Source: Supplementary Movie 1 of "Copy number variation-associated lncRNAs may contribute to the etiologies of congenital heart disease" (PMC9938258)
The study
The authors look for long noncoding RNAs lying in DNA regions whose copy number is altered in congenital heart disease. They test one of them, HSALNG0104472 (region 15q11.2), by reducing it in human induced pluripotent stem cells (iPSCs) from a healthy woman and turning these into cardiomyocytes with a differentiation kit.

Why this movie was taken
It films living cardiomyocytes differentiated from iPSCs carrying a stable shRNA against HSALNG0104472, at day 18 of differentiation according to the text. Supplementary Movie 2 is the matching control. The file is a screen recording of microscope software in live mode, with one image panel surrounded by menus. It looks like transmitted light; no fluorescent marker is described for this movie, and the blue and brown tones are not explained. The software gives the field as 622.18 × 466.55 µm. The frame interval is not stated, the on-screen counter appears to stay at zero, and real-time playback is not confirmed.

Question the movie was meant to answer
What is the contractile behaviour of these knockdown cells: is there movement, where, and how often?

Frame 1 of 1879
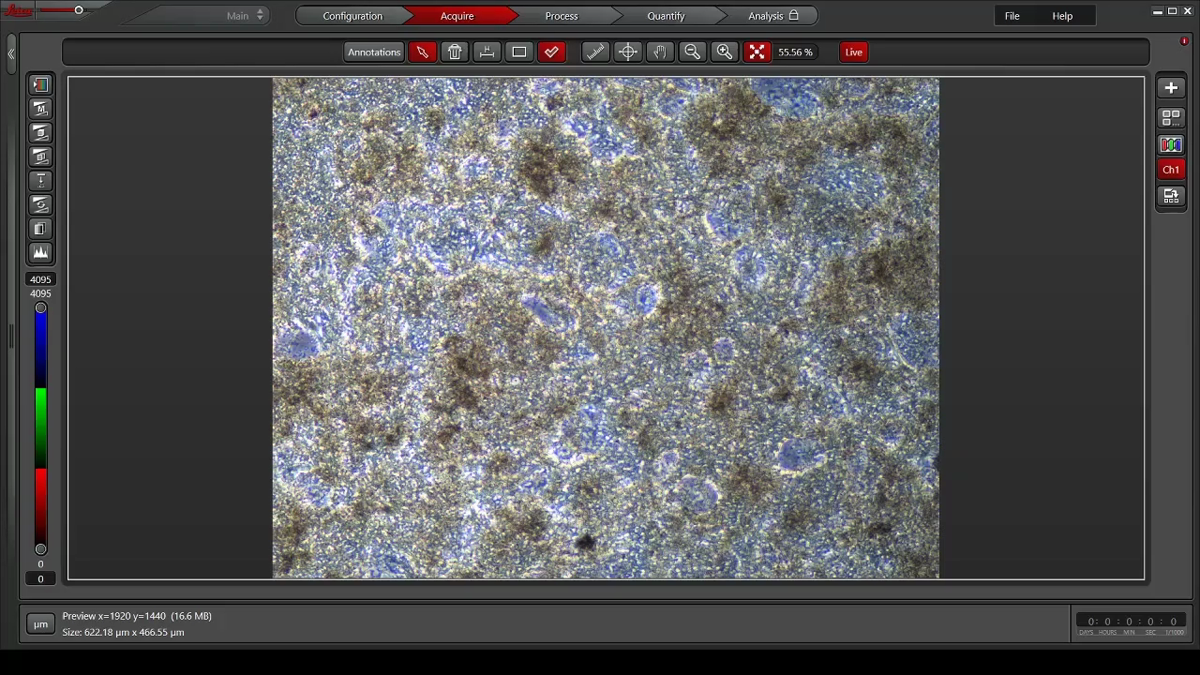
These human iPSC-derived cells carry a stable shRNA against HSALNG0104472 and have reached about day 18 of cardiac differentiation, an age at which cultures like this usually beat on their own. In other iPSC-cardiomyocytes, spontaneous depolarisation opens L-type calcium channels, and the calcium that enters, together with release from the sarcoplasmic reticulum, frees actin for myosin so the sarcomeres shorten. Pumping calcium away relaxes them, and gap junctions spread excitation so neighbours can contract together. The experiment asks whether cells with less of this lncRNA still complete that cycle, where, and how often. A defect could lie in cardiac commitment, sarcomere assembly, calcium handling or coupling, and movement alone would not say which.

At present the cells form a nearly continuous, crowded layer, so physical contact for coupling is plausible. Denser, light-blocking patches tens of micrometres across are probably piled-up cells, perhaps with dead material on top, while the smoother, bright-rimmed oval areas are probably thin spots or gaps in the layer. Individual cell borders and sarcomeres are not resolved, and without a marker the cardiomyocytes cannot be told from non-cardiac cells. One still cannot separate a resting sheet from one in mid-beat; contraction should appear as repeated, reversible tugging of these patches and gap edges.

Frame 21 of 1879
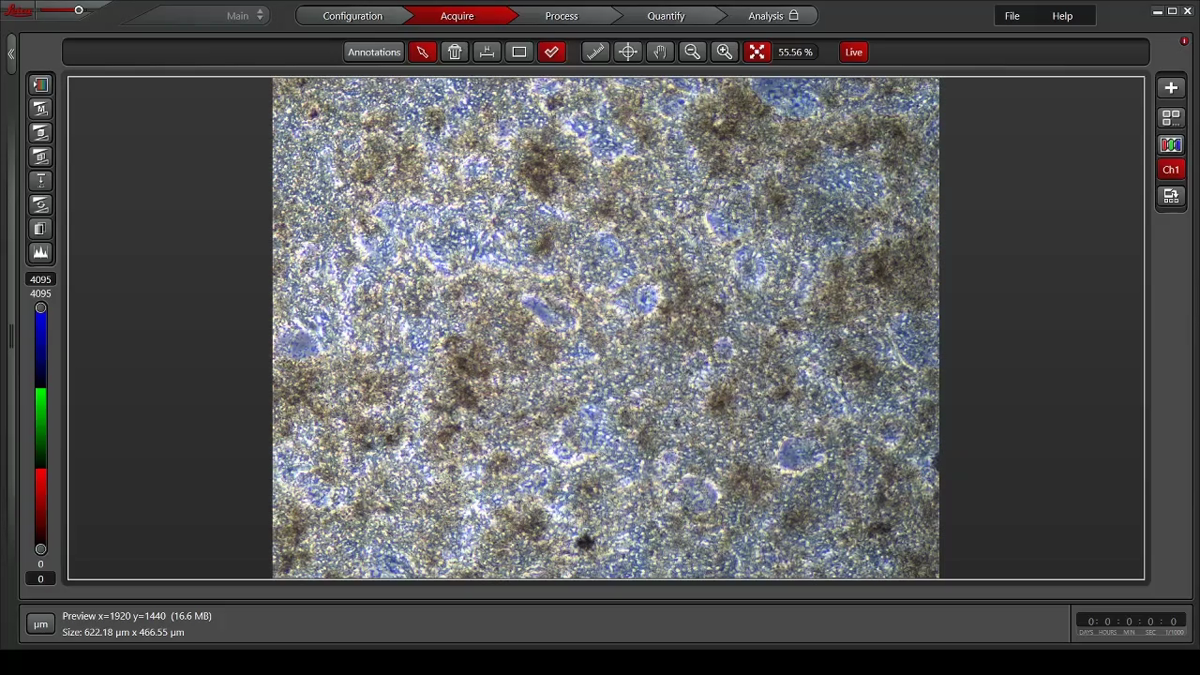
A group of knockdown cells contracts. The layer on the far side of the small round gap, seen from the elongated thin spot, is unchanged for the first few frames, then loses about 8% of its area between frames 5 and 21. Its surroundings follow: the rim of the round gap shifts by roughly 0.7 µm. Converging movement of attached cells is what shortening sarcomeres should produce, and a stage movement would instead carry the whole field one way. So at least some of these cells have functional myofilaments that are being activated.

The patch between the central clump and the thin spot has not yet shortened, so contraction is not simultaneous across the sheet. The movement is about one micrometre or less, easily lost in the granular texture. At an unconfirmed 30 frames per second, this shortening takes about half a second.

One stroke does not establish a rhythm. Nothing reports voltage or calcium, so whether an action potential triggered it is an inference from other iPSC-cardiomyocytes.

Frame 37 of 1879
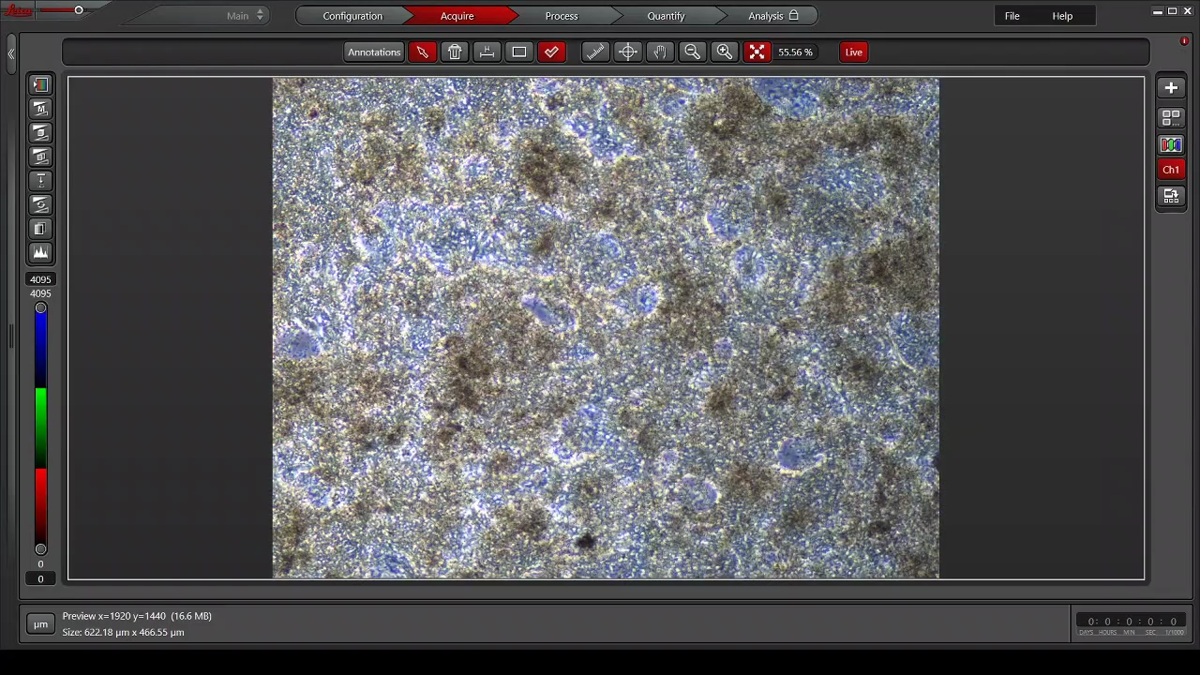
The patch between the central clump and the thin spot now contracts in its turn. Between frames 21 and 37 it loses about 6% of its area, the clump moves about 1 µm toward it, and the near rim of the thin spot moves about 1.3 µm toward it from the other side. Attached neighbours drawn in from opposite sides are the mark of a locally shortening group. The patch also darkens as it shrinks, probably because its cells crowd and thicken.

The patch beyond the round gap is still shortened and only starting to ease, so the two groups overlap in contraction but are offset by about 14 frames, or half a second at an unconfirmed 30 frames per second. They lie about 190 µm apart. In other healthy iPSC-cardiomyocyte sheets excitation travels at about 9 to 11 cm/s (PMC7844414) and would cross that distance in a few milliseconds. Weak coupling, separate pacemakers or different mechanical delays could cause so long a lag; the movement alone does not say which.

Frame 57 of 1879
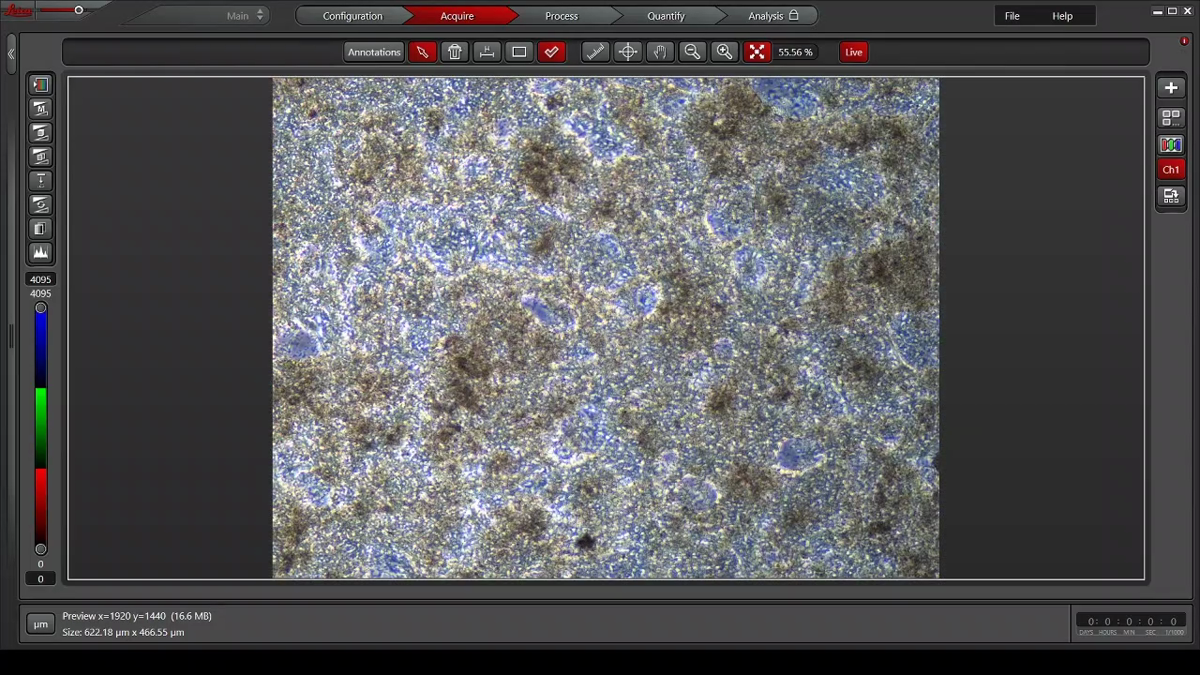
Relaxation spreads through the layer in the same order as contraction. The patch beyond the round gap lengthens steadily from about frame 41, while the patch beside the central clump stays shortened until about frame 49 and then begins to let go. The clump slides back by about 1 µm as the pull on it falls. In other cardiomyocytes relaxation follows as calcium is pumped back into the sarcoplasmic reticulum and out of the cell, letting myosin detach; that is probably happening here, though no calcium reporter shows it.

The darker, rounded look of the clump region belongs to this shortened state, since the patch is darkest while its area is smallest.

The shortened state beside the clump has held for roughly 15 to 20 frames, at least half a second at an unconfirmed 30 frames per second. Sustained calcium, slow cross-bridge detachment or low temperature could all prolong it, and a stiff surround could slow the recoil.

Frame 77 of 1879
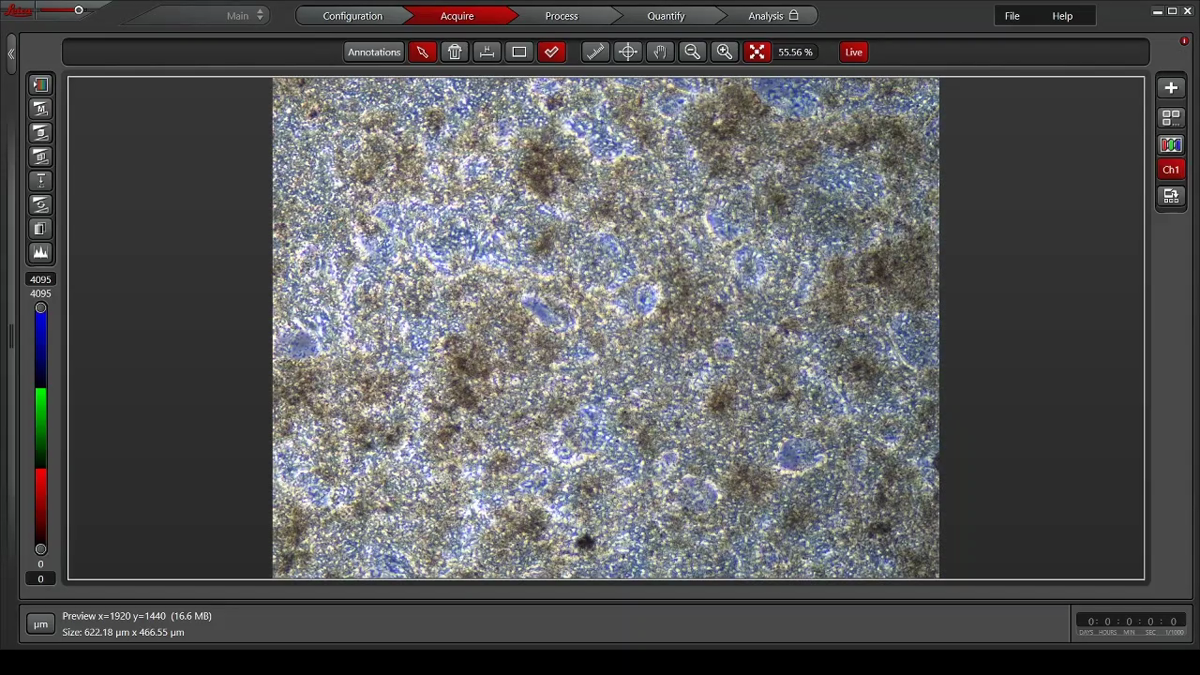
The knockdown cells finish relaxing and return almost to where they began. The patch beside the clump regains its area by frame 77, the rim of the thin spot moves back by about 0.8 µm, and the patch beyond the round gap is again at its longest. Most of the layer now lies within about 0.1 to 0.2 µm of its starting position, so the recoil is nearly complete and no residual shortening is evident.

The rounded outline at one end of the central clump fades with this lengthening, because it belonged to the contracted state. Contraction, hold and recoil have now occurred in sequence in two places, which fits one full beat.

Shortening took about 12 to 16 frames in each patch and re-lengthening about twice as long or more. That asymmetry is typical of cardiac muscle: actin and myosin engage quickly once calcium rises, while calcium removal and elastic recoil are slower. One beat suggests a cycle near 75 frames, or 2.5 seconds at an unconfirmed 30 frames per second.

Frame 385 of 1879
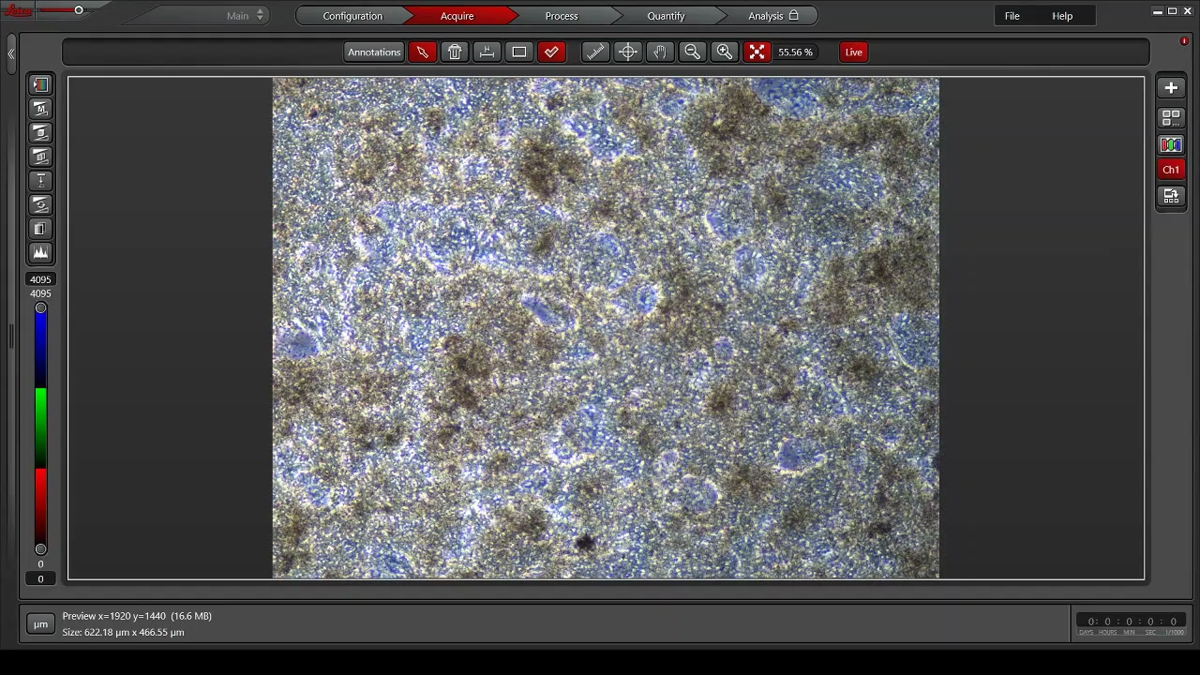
The knockdown layer is beating regularly. The patch beside the central clump contracts four more times since frame 77, about every 75 frames, and each contraction is preceded by one in the patch beyond the round gap. In the last 76 frames the clump patch shortens by about 6% at frames 321 to 333, holds, and relaxes by frame 385, where the layer is again at rest and the other patch is just starting its next stroke.

The recurring rounded outline is this contraction, and the clump and thin-spot rim are pulled toward the patch and released each time. The layer comes back to the same architecture because the cells recoil fully, which argues against progressive contracture.

At an unconfirmed 30 frames per second the rate is about 24 beats per minute. A slow pacemaker or a culture that has cooled could produce this. In other iPSC-cardiomyocytes cooling slows beating, and it stops near 20 °C (PMC10098744).

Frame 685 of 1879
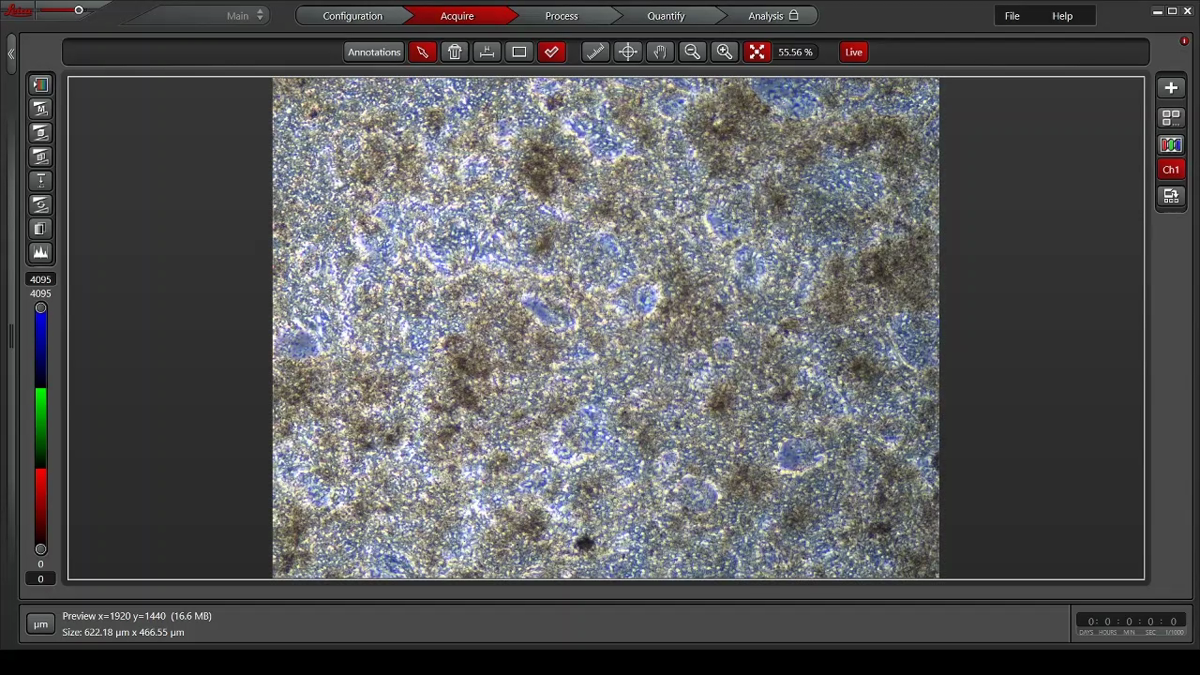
The knockdown cells keep beating with a steady rhythm and no sign of fatigue. The patch beside the clump contracts four times between frames 385 and 685, again about every 75 frames and by about 6% of its area. In the last 76 frames the patch beyond the round gap shortens first, the clump patch follows from about frame 625 to 637 and both have relaxed by frame 685. Frame 685 matches frame 385 to within about 0.1 µm because the two lie almost exactly four beats apart.

The full return each time also argues against a slowly developing contracture, in which uncleared calcium would keep sarcomeres shortened and gradually widen the gaps.

The constant order, with the patch beyond the round gap always leading, suggests that the two groups are linked rather than beating independently. Electrical coupling through gap junctions is the usual link in cardiac sheets, but pulling on neighbours could also help keep them in step.

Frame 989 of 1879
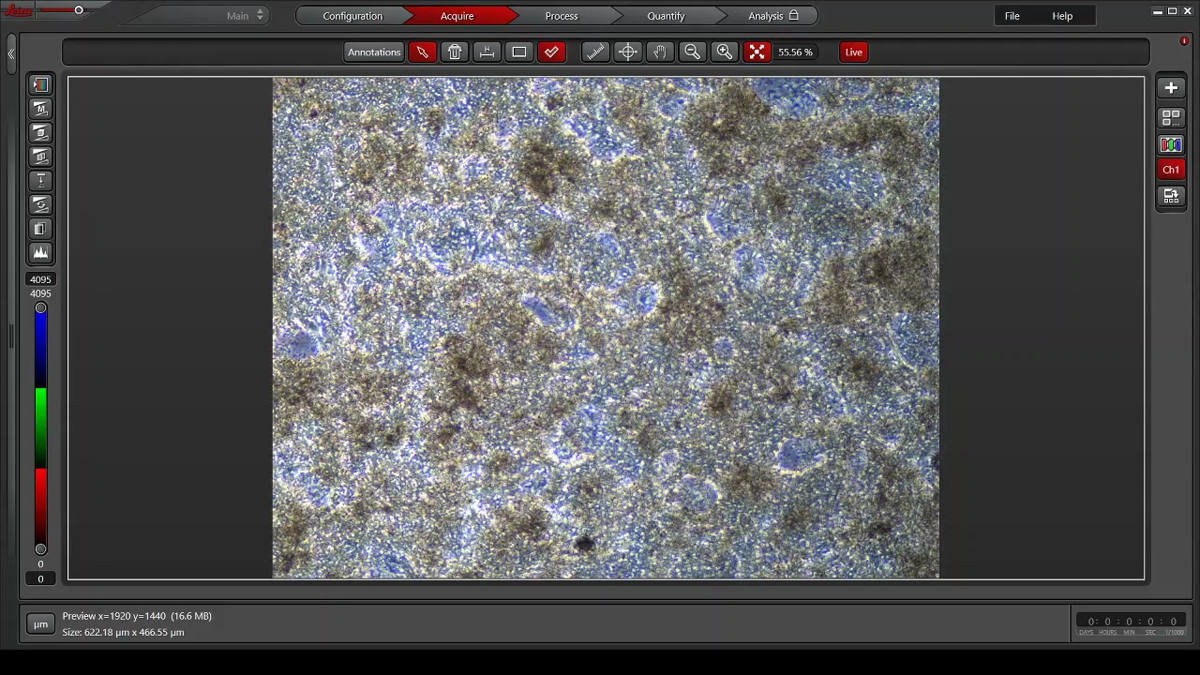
The knockdown layer is still beating just past the midpoint of the movie, and its rhythm has not drifted. Four more contractions cross the patch beside the central clump between frames 685 and 989. The last of them shortens it by about 6%, draws the clump and the thin-spot rim toward it, and has relaxed by frame 989. That frame falls at the same point of the cycle as frame 685, so the two look alike although the cells moved throughout the interval.

The cells stay attached and no gap opens, so the sheet withstands its own pulling, and repeated contraction shows that these cells are alive and can sustain cross-bridge cycling.

The cycle stays within a frame or two of 75, as expected if one dominant pacemaker drives both groups. Conditions on the microscope could still set the slow rate: in other iPSC-cardiomyocytes cooling slows beating, so a control filmed under the same conditions would help separate temperature from knockdown.

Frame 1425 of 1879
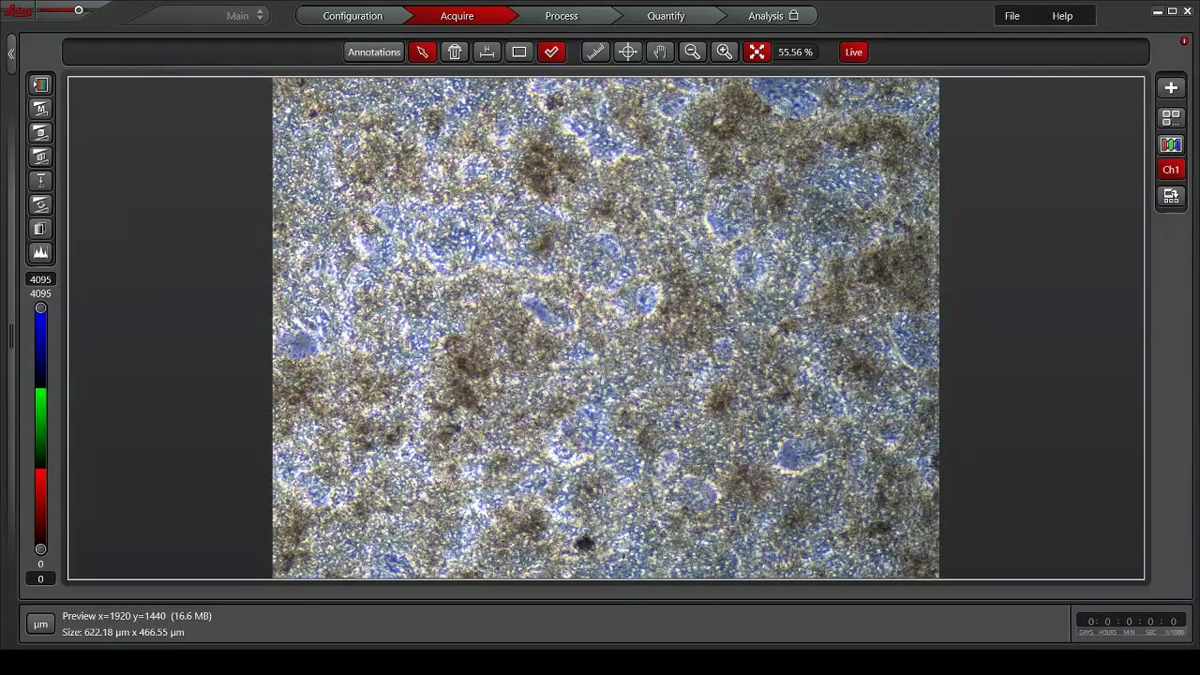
The knockdown layer continues its slow, regular beat. From frame 989 to 1425 the patch beside the clump contracts six times. In the last 76 frames the patch beyond the round gap shortens from about frame 1365 to 1381, the clump patch follows over about frames 1381 to 1393, and at frame 1425 both are partway through relaxation.

The extent of shortening matches the earlier beats, about 6% in the clump patch and 8% in the other, so neither cell group is losing strength over the recording. Between these patches the layer moves by about a micrometre or less, and much of that movement may be passive towing, because a cell that does not contract is carried along by one that does. Which cells in between are cardiomyocytes cannot be told without a marker.

The small movement could reflect few cardiomyocytes, weak force in each, or firm attachment to a stiff surface; sarcomere staining and a force measurement would help separate these.

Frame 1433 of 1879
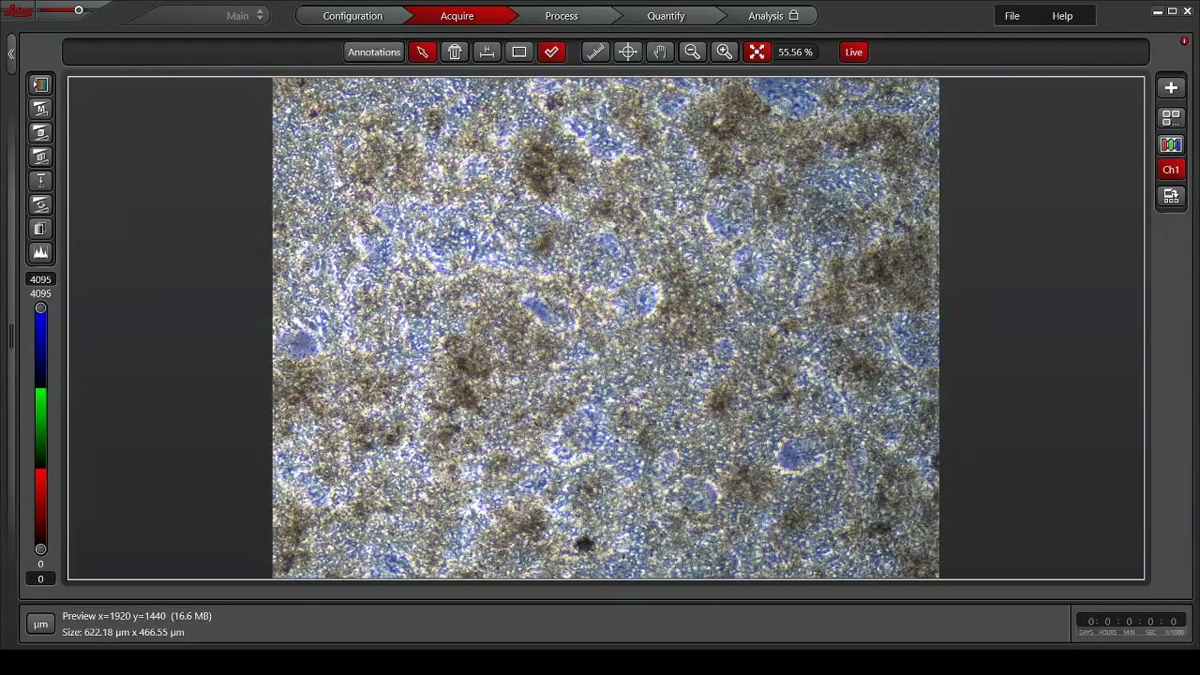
The knockdown layer is in the late part of relaxation. Over these eight frames the patch beside the central clump regains about 2% of its area, and the near rim of the thin spot moves away from it by about 0.3 µm. The patch beyond the round gap, which shortened first, is already close to full length and gains only about half a percent. Neither group starts a new contraction.

The slow return probably reflects both falling calcium and elastic recoil of the attached neighbours, which were stretched while the patch was short. The movie cannot separate these.

At an unconfirmed 30 frames per second, the interval lasts about a quarter of a second, a small part of the cycle. It adds no information on the beat rate, but it does show that the cells are lengthening here rather than sitting at rest.

